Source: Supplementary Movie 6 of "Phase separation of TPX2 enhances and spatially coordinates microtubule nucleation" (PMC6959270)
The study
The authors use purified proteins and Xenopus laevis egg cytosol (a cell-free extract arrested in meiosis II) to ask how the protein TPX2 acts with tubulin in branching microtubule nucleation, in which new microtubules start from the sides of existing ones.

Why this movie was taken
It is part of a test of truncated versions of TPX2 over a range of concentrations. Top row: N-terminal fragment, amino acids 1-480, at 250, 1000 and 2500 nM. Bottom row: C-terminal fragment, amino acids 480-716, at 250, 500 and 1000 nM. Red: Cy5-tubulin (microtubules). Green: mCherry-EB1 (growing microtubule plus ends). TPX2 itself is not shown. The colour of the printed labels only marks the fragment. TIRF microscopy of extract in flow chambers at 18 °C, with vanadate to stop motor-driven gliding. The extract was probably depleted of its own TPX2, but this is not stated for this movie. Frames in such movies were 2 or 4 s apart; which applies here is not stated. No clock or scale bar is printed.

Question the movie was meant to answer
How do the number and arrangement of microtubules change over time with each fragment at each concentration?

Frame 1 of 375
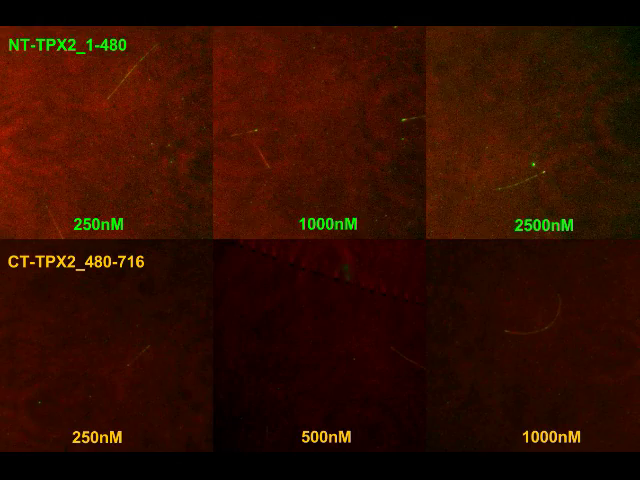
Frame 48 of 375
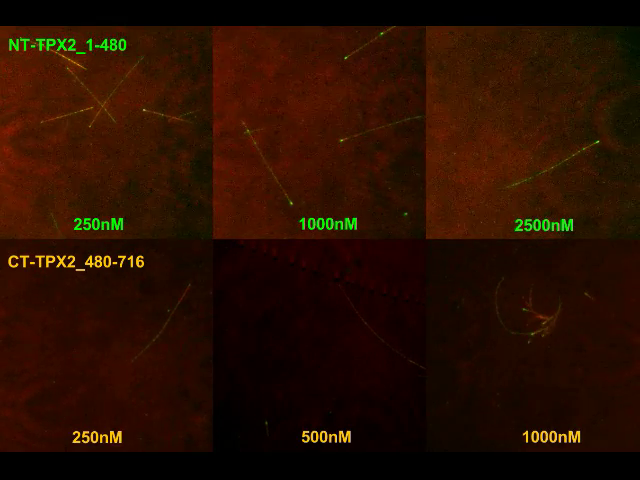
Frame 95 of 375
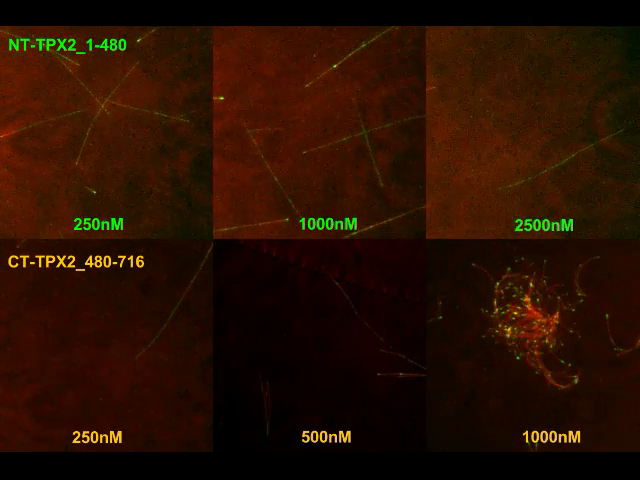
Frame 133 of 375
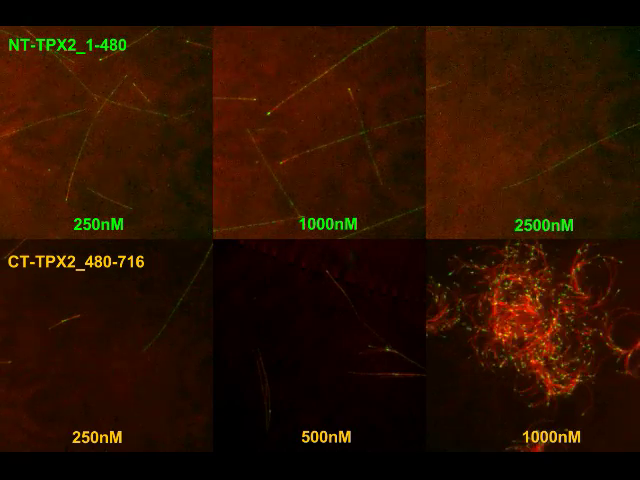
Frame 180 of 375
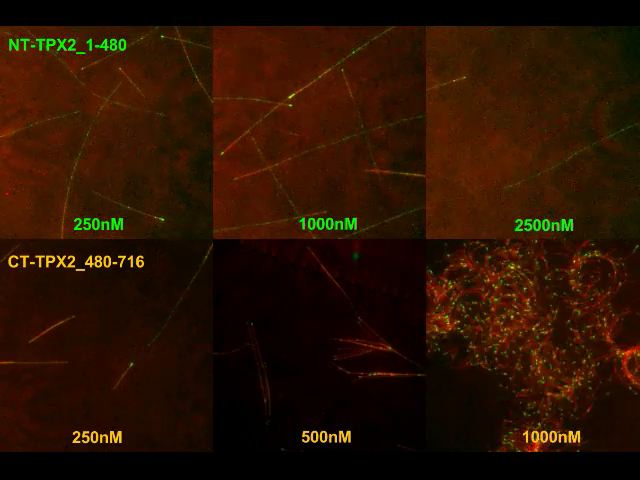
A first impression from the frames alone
Microtubules grow along near-circular paths at high C-terminal dose, so new lattice bends as it forms. Seen: the first microtubule is already an arc at frame 1. Its EB1 end keeps turning the same way until the path is nearly a closed circle by about frame 65. Other filaments later form arcs and a loop of broadly similar size (about frames 86-193). At 500 nM long microtubules are only gently bent, and with N-terminal fragment they are nearly straight even at 2500 nM. Inference: steady turning of newly polymerised lattice before crowding fits an intrinsic curvature better than a filament landing bent. The C-terminal half may bind the lattice asymmetrically, alter protofilament number or twist, or link the lattice to the glass. A shared radius or a shared turning direction would be a structural signature. The background does not predict this.

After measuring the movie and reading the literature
High TPX2 tail dose makes microtubules grow curved
In frog-egg extract with the highest filmed dose of the tail half of the spindle protein TPX2, alone or in four fusions, many microtubules grow along arcs of roughly 10 micrometre radius, while at the lowest doses, or with the head half alone, they grow nearly straight; the cause was not tested.

What could not be tested comes first: no movie uses purified protein, varied tethering or a motor inhibitor series, so the cause of the curvature stays open. A test restricted to sparse frames failed for lack of tracks.

What is seen is clear. Microtubules are stiff and normally grow nearly straight near glass. With the N-terminal half of TPX2 they do so even at 2500 nM. With the C-terminal half at 1000 nM the first filament is already an arc, and its EB1-marked tip turns the same way through about three quarters of a circle before the field fills. Later filaments also curve.

Circles fitted to EB1 tracks give a median radius of 35 px at 1000 nM, against 122 and 204 px at 500 and 250 nM and 273-463 px for the N-terminal fragment. Short tracks exaggerate curvature, so I repeated the fit on matched lengths: 34 px against 89, 111 and 158-202 px. The step to the top dose survives; the lower steps are weak.

The best support is repetition. All 5 of 5 C-terminal constructs, including four with unrelated N-terminal parts, have at least half of matched tracks tighter than 45 px at their top dose, against at most 36 per cent in 10 of 10 lower-dose fields and 4 per cent in 3 of 3 N-terminal fields. Two constructs reach this at only 100 nM. Full-length protein shows a weaker trend, measured in dense fans.

Lattice already laid down on the first arc stays put while the tip turns. In the three cleanest of eight followed tips, lattice settles about half a pixel inside the tip's path; others show almost none. Bending at or just behind the end is therefore suggested, not shown.

The first reader's hoped-for signature is absent: both turning senses occur in 5 of 5 top-dose fields, and radii vary threefold. A bent or helical lattice flattened near glass would fit, but so might adhesion to TPX2-coated glass. Strong nucleation begins at the same doses, and the straight N-terminal control does not branch, so it cannot separate the two; arcs that precede branching argue against that rival.

The source paper plots microtubule number, not shape. The nearest known result I opened is MAP6-induced coiling. I rate this a real, repeated, apparently unreported effect of a known kind, mechanism unproven, with one field per condition, an inferred scale and one key earlier paper not found.

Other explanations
(a) Surface adhesion or tethering near protein-coated glass (0.22). For: the source says high TPX2 coats the coverslip; old lattice is immobile; mixed turning. Against: adhesion alone gives no obvious reason for steady one-way turning. Not testable here.
(b) Bending secondary to strong nucleation, e.g. tubulin depletion or bundled daughters (0.13). For: same dose threshold as MT number (Supp. Figs 5F, 6B, 6D, 7F). Against: IDRnoTB1000 arc at frames 5-25 precedes visible branching by about 90 frames; full length at 100 nM already nucleates at the maximum rate (Fig. 3c) with R=102 px.
(c) Residual motor force, e.g. Eg5, which TPX2 binds, if vanadate blocks it only partly (0.1). Against: no sliding of old lattice. No inhibitor test available.
(d) Flow, drift or filaments landing bent (0.03). Against: fixed lattice, opposite turns in one field.
(e) Tracking or movie artefact (0.02). Against: arcs plain by eye in three files, straight filaments in neighbouring panels; chord matching keeps the contrast.

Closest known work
Nearest opened: PMC8131560 (passages), a review stating that intraluminal MAP6 makes microtubules coil in vitro into helices of conserved pitch and width (primary paper PMC7112752 not opened). Same: a microtubule-binding protein imposes bend. Differs: luminal neuronal protein, regular helix, in vitro; here arcs of mixed sense near glass in extract. Left as new: dose-dependent arc growth with TPX2's C-terminal module.
PMC10284871 (opened, word search only): structure of TPX2 alpha5-alpha7 on the lattice; no match for curv/bend/bent/straight.
PMC5679754 (opened, passages): cryo-EM of TPX2 on microtubules; curvature of ends and sheets, no filament bending in the passages seen.
PMC7048138 (abstract only): doublecortin-domain protein of strongly curved conoid fibres.
PMC6519983, PMC6959992 (abstracts only): TPX2 branching, no curvature mentioned.
The earlier truncation paper (ref. 23 of the source) was not found in three searches, so prior mention there cannot be excluded.

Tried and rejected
Shared turning direction: rejected, both senses in 5 of 5 top-dose fields. One shared radius: rejected, 12.7-42.4 px. Later bending of the whole filament: rejected for the mother arc. Bending delayed behind every tip: not shown; clear in the 3 cleanest of 8 tips, near zero in others, and longer lags pick up neighbours. Specific to the bare C-terminal fragment: rejected, 4 of 4 chimeras. Specific to 1000 nM: rejected, two chimeras bend at 100 nM. Smooth dose-curvature law: not shown, the 250-500 nM step shrinks to 111 vs 89 px with matched chords. Sparse-frame test: failed for lack of tracks. Spliced or repeated frames: none.

